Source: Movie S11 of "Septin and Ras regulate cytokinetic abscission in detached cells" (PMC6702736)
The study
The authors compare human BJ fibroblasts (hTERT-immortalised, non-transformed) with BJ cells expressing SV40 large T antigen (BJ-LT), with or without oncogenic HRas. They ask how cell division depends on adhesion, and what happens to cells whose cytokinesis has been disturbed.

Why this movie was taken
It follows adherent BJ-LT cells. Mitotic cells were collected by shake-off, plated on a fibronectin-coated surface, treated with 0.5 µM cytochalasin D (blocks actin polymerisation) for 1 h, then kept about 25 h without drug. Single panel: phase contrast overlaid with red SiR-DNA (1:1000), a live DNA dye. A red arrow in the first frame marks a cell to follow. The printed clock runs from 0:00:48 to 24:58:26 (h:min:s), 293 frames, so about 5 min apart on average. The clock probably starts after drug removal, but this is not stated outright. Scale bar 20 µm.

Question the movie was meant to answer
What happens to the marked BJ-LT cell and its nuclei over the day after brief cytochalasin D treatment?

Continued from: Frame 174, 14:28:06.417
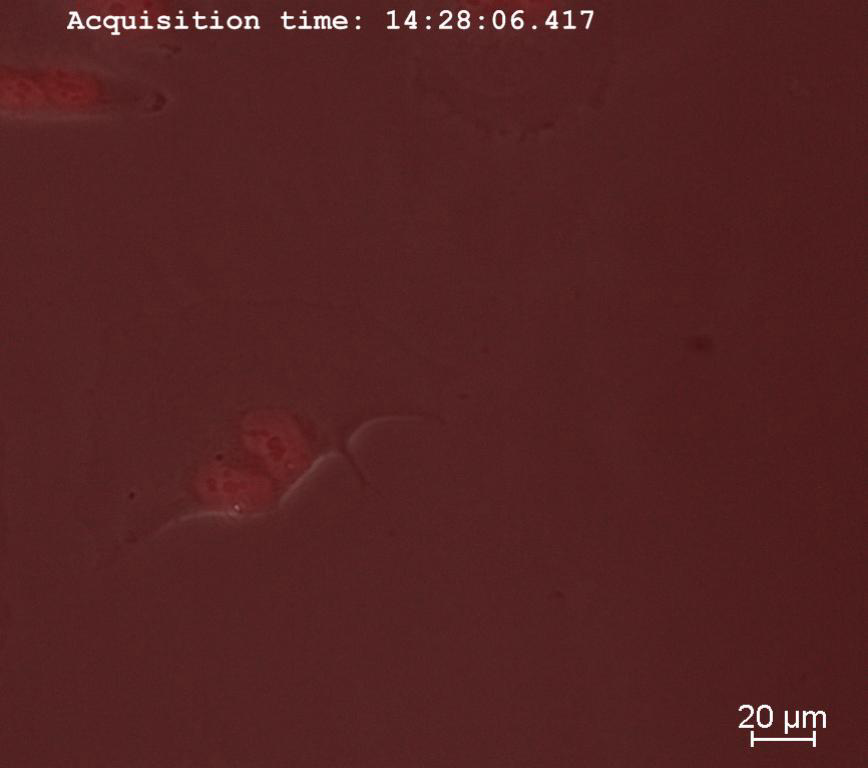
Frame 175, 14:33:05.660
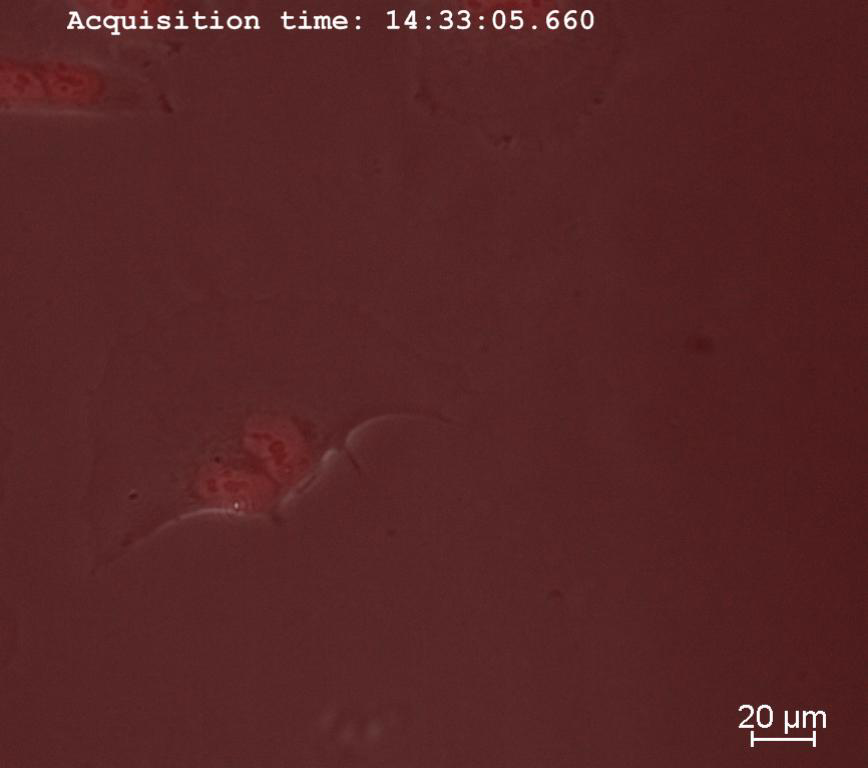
The marked fibroblast stays binucleate in interphase and changes little in five minutes. Both nuclei move no more than about 2 µm and remain pressed together, and SiR-DNA still outlines several nucleoli in diffuse chromatin, so mitotic entry is not visible.

The cell keeps its lower margin under tension: bright concave arcs still span the same anchored points and hug the nuclei. The short spike between the two larger arcs shortens by roughly 4 µm, probably a retraction fibre being drawn in or peeling off. A thin dark fold and a small point now mark the border beside the nuclei, perhaps membrane buckling as this rear edge contracts. The opposite fan's faint outline is easier to follow, probably because focus improved, so this broad lamella remains spread. With a taut rear and a wide front, the cell looks polarised, but its nuclei have not yet moved toward the fan.

The spindle-shaped neighbour keeps its two nuclei in line, and the fibroblast entering from above keeps ruffling, its edge advancing only a few micrometres.

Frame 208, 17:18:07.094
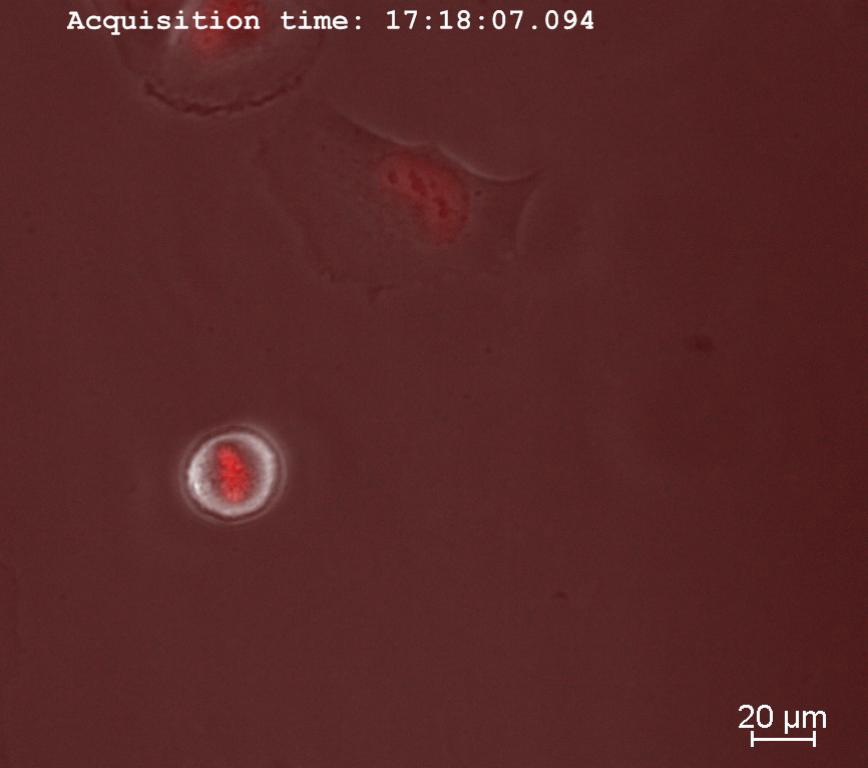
The marked fibroblast has entered mitosis with both nuclei, so failed cytokinesis did not stop it from cycling, probably because large T disables the pRb and p53 brakes; p53-null mouse fibroblasts likewise escape the arrest that wild-type cells show after failed division (PMC554097). Until 15:53 it remains spread, with two nucleoli-containing nuclei. By 16:23 the lamellae have withdrawn into two tapered processes, the nucleoli have faded and the boundary between the nuclei is blurring. At 16:28 the SiR-DNA signal has collapsed into one compact, brighter cluster, so the nuclear envelopes have probably just broken down and the two chromosome sets mix. The cell then rounds and turns bright in phase contrast, probably through RhoA-driven cortical tension and adhesion loss.

By 16:43 the chromosomes form one bar, apparently a shared metaphase plate, which persists at 17:18, probably under the spindle checkpoint. Extra centrosomes may be clustered into two poles, but spindle poles are not visible and a plate seen edge-on could hide multipolarity.

The margin beside the nuclei had re-spread by 15:28, so the rear I assigned there was temporary. The fibroblast from above crawls closer in interphase, its chromatin visible as one indented patch.

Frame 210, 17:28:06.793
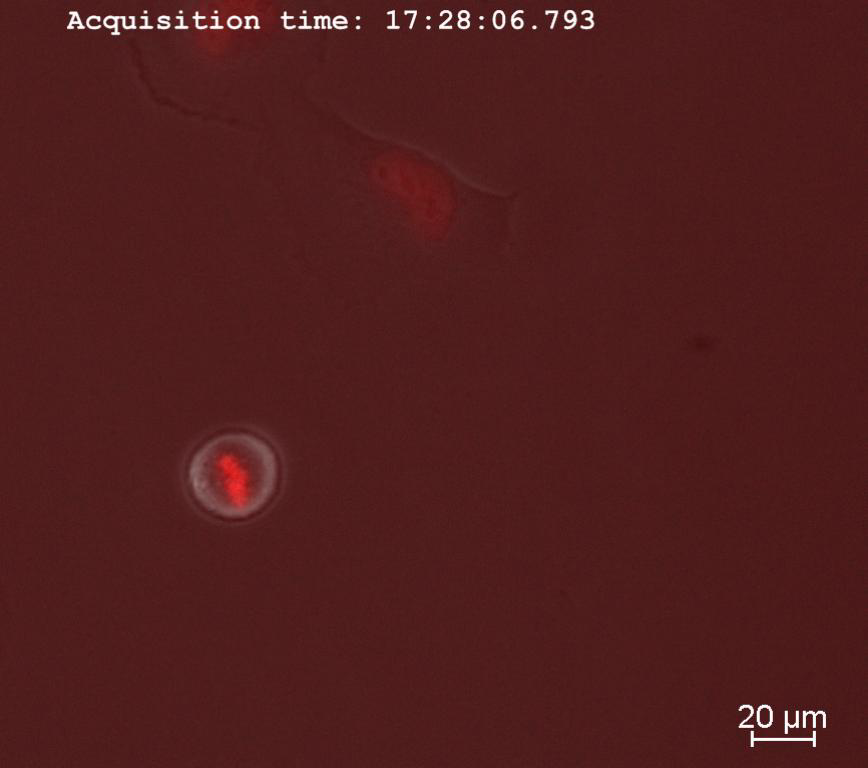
The marked fibroblast holds its metaphase plate, with no anaphase separation or furrow, about 45 min after the plate was first seen. SiR-DNA shows a slightly bent bar roughly 15 µm long and 7–8 µm wide. It looks barely 1 µm thinner than at 17:18, and the change comes as the focus shifts, so tighter chromosome alignment is not shown. The persistence suggests that the spindle checkpoint still restrains APC/C–Cdc20, perhaps because a doubled chromosome set takes longer to attach. The bend could reflect uneven alignment or extra poles, but it does not reveal either. The cell stays round; its dimmer rim matches dimming across the field, not loss of cortical rounding.

The nearby interphase fibroblast draws its pointed corner inward by about 10 µm, and its nucleus shifts about 3 µm in the same direction, consistent with rear retraction. The uppermost fibroblast's ruffling edge advances toward it by several micrometres.

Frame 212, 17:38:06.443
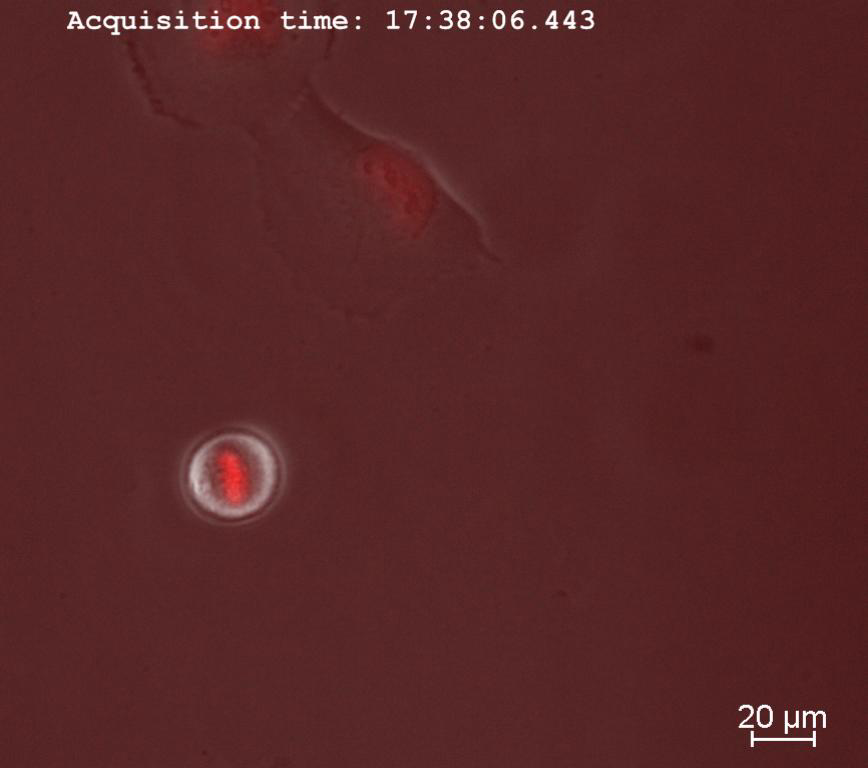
The marked fibroblast is still in metaphase, about 55 min after its plate was first seen, and neither anaphase separation nor furrowing has begun. SiR-DNA shows the kinked bar becoming straighter by 17:38 without narrowing. Kinetochore microtubules may be evening out chromosome alignment, although a slight spindle rotation or refocusing could look the same. A straighter single bar fits a mostly bipolar spindle better than an openly multipolar one, but an edge-on view still cannot settle this. The cortex stays round; its brighter rim accompanies brightening across the field.

The nearby interphase fibroblast continues retracting its rear. Its blunt corner collapses into a taut, nearly straight border with a short tail, probably under actomyosin tension, and its nucleus shifts about 5 µm away from that side. On the opposite side, its thin lamella extends toward the marked cell, with a small ruffle advancing several micrometres between 17:33 and 17:38, though clearer focus also makes this edge easier to see. The uppermost fibroblast's ruffling edge makes little net advance.

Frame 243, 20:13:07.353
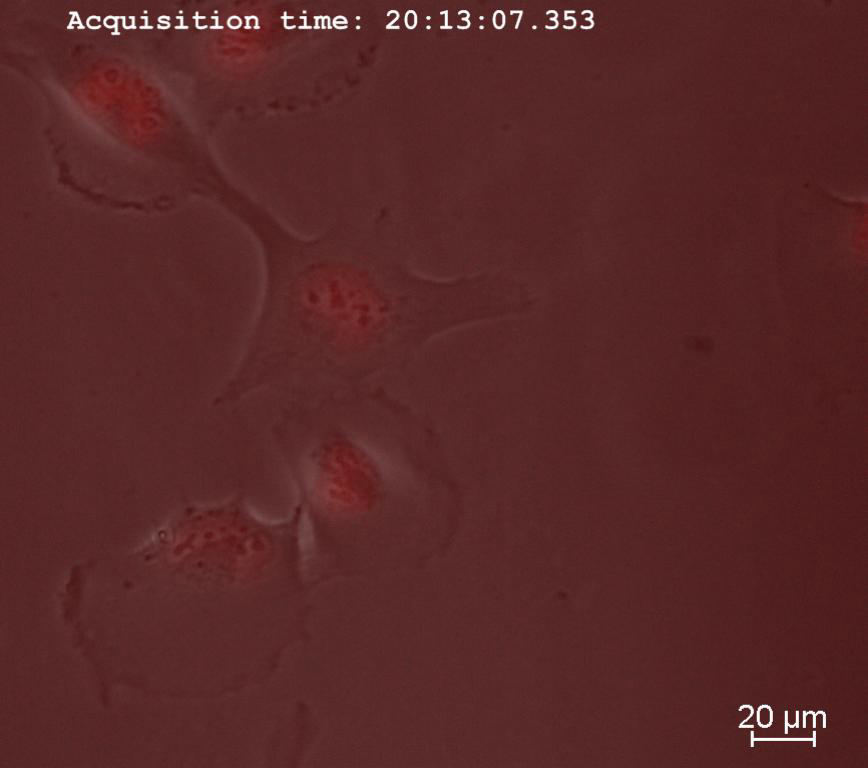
The marked fibroblast completes a two-way division of its chromosomes and furrows normally, so its actomyosin ring works this time. The single plate holds at 17:43; by 17:48 two parallel chromosome masses have separated, so anaphase comes about 80 min after the chromosomes first clustered. The cell elongates and begins to furrow by 17:53, the furrow is deep by 17:58, and by 18:03 one daughter is already flattening. The two-way split makes my multipolar alternative unlikely: extra centrosomes, if present, were probably clustered, which p53 loss makes less reliable in tetraploid mouse fibroblasts (PMC3208627).

Both daughters spread behind ruffling edges by 18:13, as mitotic exit restores adhesion. Their chromatin expands, and nucleoli are visible by about 18:38, showing re-entry into interphase. Each seems to hold one nucleus, so binucleation is resolved, though probably not the doubled DNA. One nucleus is broader and irregular, the other compact in a thicker cell body; flattening could explain this, but unequal segregation is possible. A bright, narrow junction persists between the daughters at 20:13, so abscission is not demonstrated.

The interphase neighbour moves its nucleus about 40 µm toward the daughters and becomes multipronged, with taut concave borders.

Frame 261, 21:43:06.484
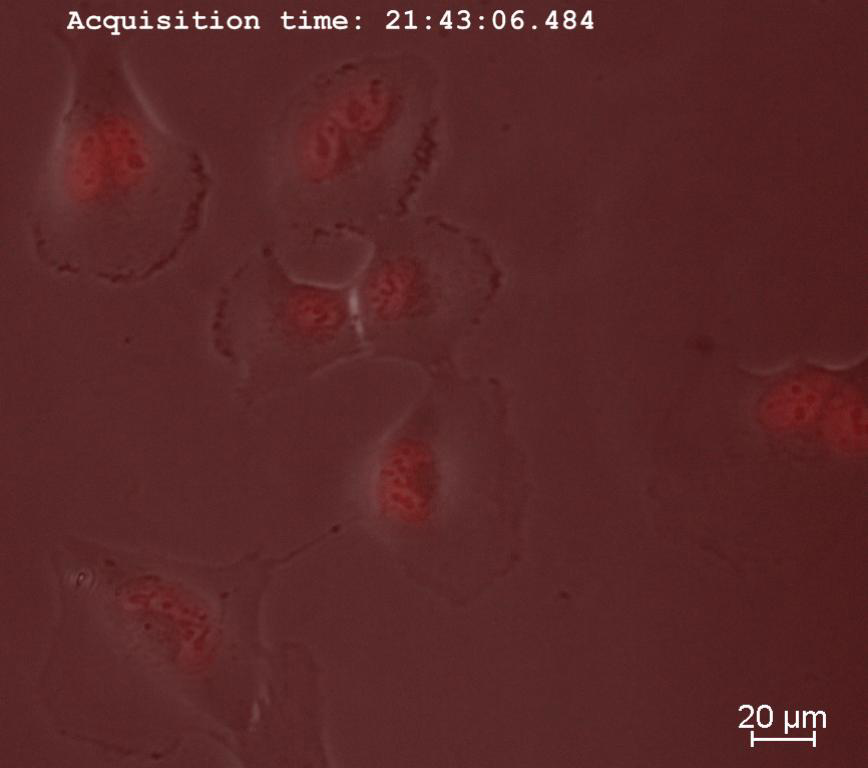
The marked cell's daughters are now pulling apart as interphase fibroblasts, so this division holds. Their nuclei move from roughly 45 to 85 µm apart, and the bright junction draws out by 20:33 into a thin strand bearing a dark knob. A strand that forms directly from the sisters' junction and carries one central knob is probably the cytokinetic bridge with its midbody. At 21:43 it can still be followed from the broad daughter's tapered process through the knob to the compact daughter, so the cells look separated but abscission has probably not happened. One daughter's nucleus stays broad and curved, the other oval, and neither divides again.

The multipronged neighbour was approaching mitosis. Its chromatin condenses by 20:33, and by 20:38 it is rounding between three retraction fibres. SiR-DNA shows a plate at 20:58, two separated masses at 21:03 and a deep furrow by 21:08. Both daughters are spreading by 21:28 and have re-formed nucleoli by 21:43. It takes about 25 min from rounding to anaphase, against about 80 min from chromosome clustering to anaphase in the marked cell, which fits slower alignment of a doubled chromosome set.

A fibroblast entering at the far side shows two abutting nuclei, probably another binucleate cell.

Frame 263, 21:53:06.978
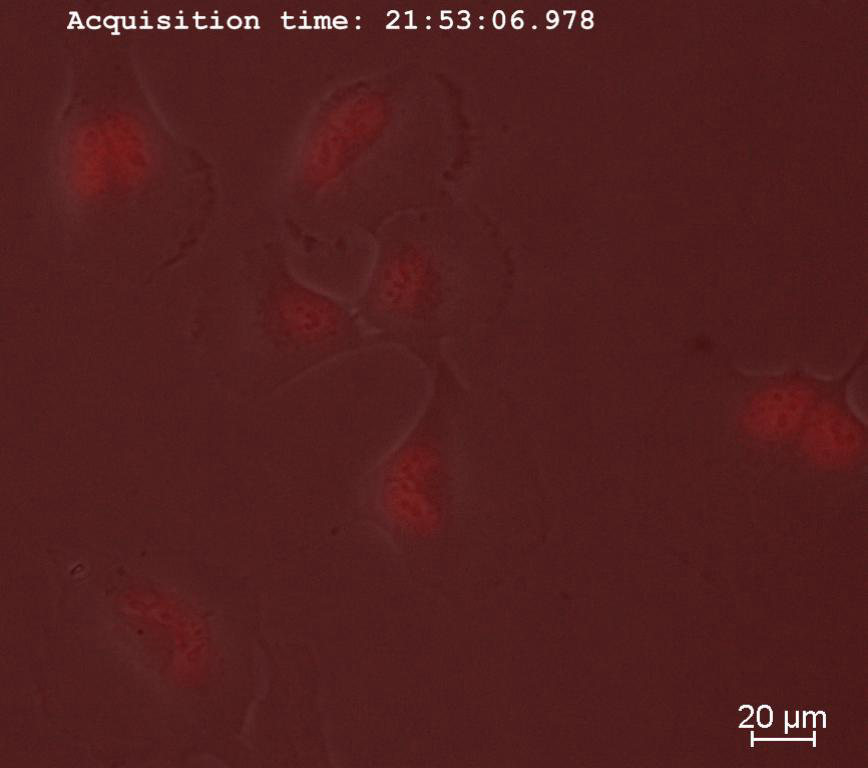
The marked cell's daughters keep moving apart in interphase, their nuclei going from about 85 to 90 µm apart in ten minutes. The dark knob holds its place while the compact daughter shifts away and draws out a short tail that ends at it. The knob is therefore still joined to that daughter, and its stillness could mean that tension from the two sides is balanced or that it sticks to the substrate. Phase contrast has dimmed across the field, so the thinner strand toward the broad daughter is hidden and cannot be judged; abscission stays unproven. Neither daughter shows rounding or a second nucleus.

The neighbour's daughters also separate, their nuclei going from roughly 27 to 33 µm apart. The long bright border between them shrinks to a small junction as the concave gap beside it deepens, so traction from their opposite spreading fronts is probably drawing out the contact.

The far-side fibroblast brings both abutting nuclei into view, each with its own nucleoli and a notch between, strengthening the binucleate reading. It advances about 6 µm, its rear pulled into taut arcs.

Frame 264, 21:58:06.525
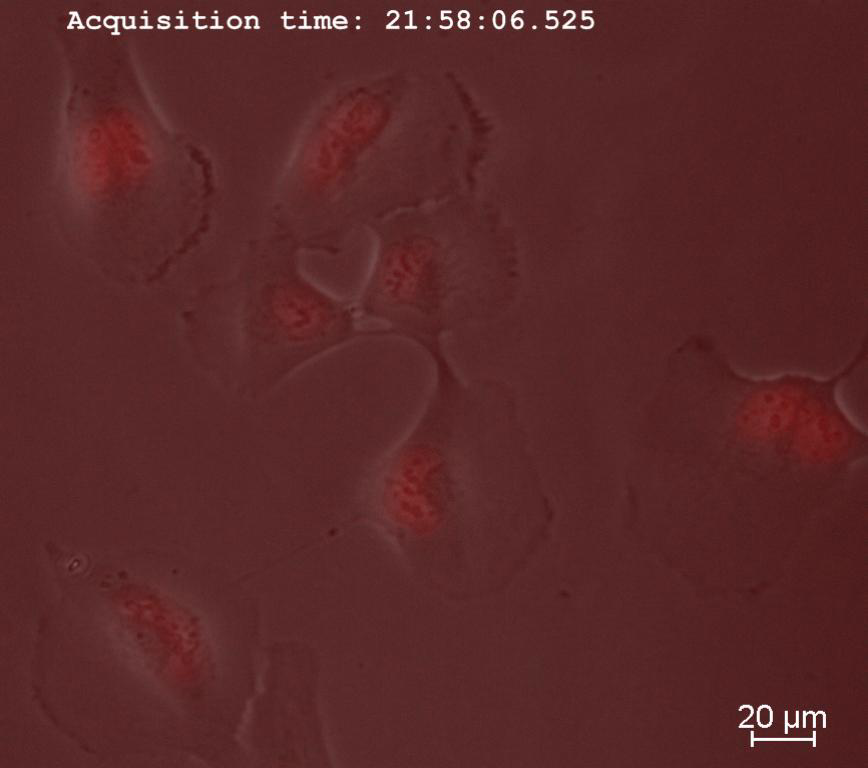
The marked cell's daughters stay in interphase and hardly move, with nuclei still about 90 µm apart, and they still appear to be connected. As phase contrast brightens, a straight strand can be followed from the tip of the compact daughter's tail, through the stationary dark knob, to the edge of the broad daughter's lamella. This supports a stretched intercellular bridge with its midbody, four hours after furrowing. A bridge already cut but stuck to the fibronectin could look similar, since cytoplasmic continuity cannot be seen, so abscission remains undecided.

The neighbour's daughters keep separating, their nuclei going from roughly 34 to 39 µm apart, mostly because one crawls away. A small bright junction still joins them, probably under traction.

The far-side binucleate fibroblast shifts both nuclei about 3–5 µm away from its edge-side arc. Its broad lamella is now visible, but it was probably already there, hidden by dim contrast. The uppermost fibroblast's ruffled edge advances about 5 µm.

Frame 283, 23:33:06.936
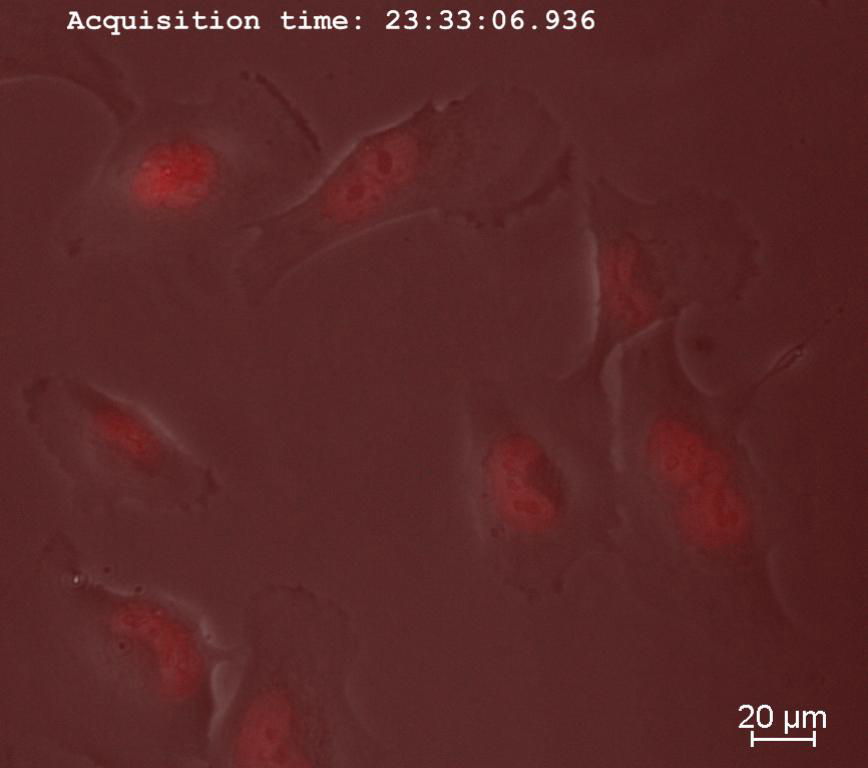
The marked cell's daughters cut or lose their last link and move further apart as separate interphase fibroblasts, their nuclei going from about 90 to 125 µm. At 22:03 the strand shows a gap beside the broad daughter, leaving a short stub at that cell's edge. The knob then moves about 18 µm in ten minutes and reaches the compact daughter's margin by 22:13, trailing a free strand that shortens and is gone soon after 22:38. A bridge severed on one side, recoiling with its midbody remnant to one daughter, explains this best, although mechanical breakage is not excluded. Neither daughter becomes binucleate. The broad daughter stays put, folding its margin against a fibroblast entering from below.

The neighbour's daughters stretch their junction to a thin strand by 22:13 and lose it by 22:18. The smaller one rounds its rear, as expected when tension is released, then briefly touches the upper fibroblast before crawling off; their nuclei end roughly 165 µm apart.

The far-side fibroblast, still binucleate and undivided, carries both nuclei about 35 µm inward and narrows, leaving a retraction fibre. The upper fibroblast's SiR-DNA brightens and its nucleoli blur while the cell body is thick around the nucleus; it stays spread, so reversible thickening fits better than mitotic entry. The cell beside it shows two adjoining nuclei, each with one large nucleolus, and is probably binucleate.

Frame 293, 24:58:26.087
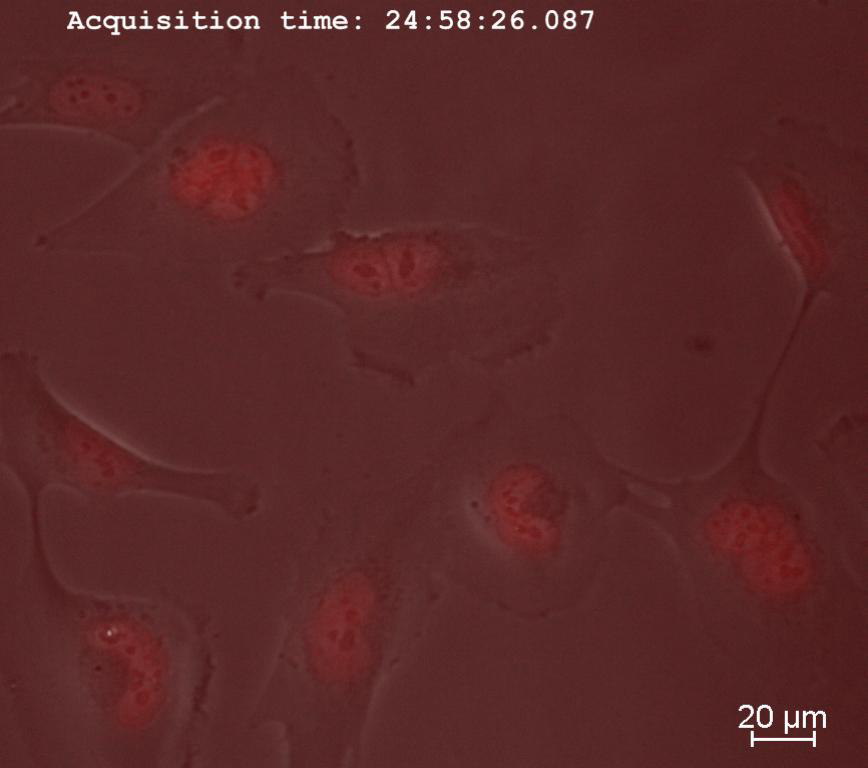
The marked cell's daughters end the movie as separate interphase fibroblasts, so its line has gone from one binucleate cell, through one mitosis, to two cells with apparently one nucleus each. Their nuclei finish about 130 µm apart. Each is curved but continuous, with clear nucleoli; the compact daughter's now bends around a paler zone, probably housing the centrosomes. Each also carries about twice the total SiR-DNA signal of the dividing neighbour's daughters in the same frame, and the two sisters agree to within about 15%. That fits doubled DNA shared roughly evenly, although dye brightness is only a rough measure of ploidy. The broad daughter frees its fold as the fibroblast from below crawls about 40 µm between the sisters.

The upper fibroblast's nucleoli become clear again by 23:58 and its nucleus widens into several lobes, so it is in interphase. The binucleate cell beside it reverses polarity: ruffles build along its lower margin, and its pair of nuclei follows by nearly 30 µm.

One of the neighbour's daughters crawls about 55 µm, away from the far-side binucleate cell, stretching their contact into a thin strand. They are not sisters, so such strands need not be cytokinetic bridges.

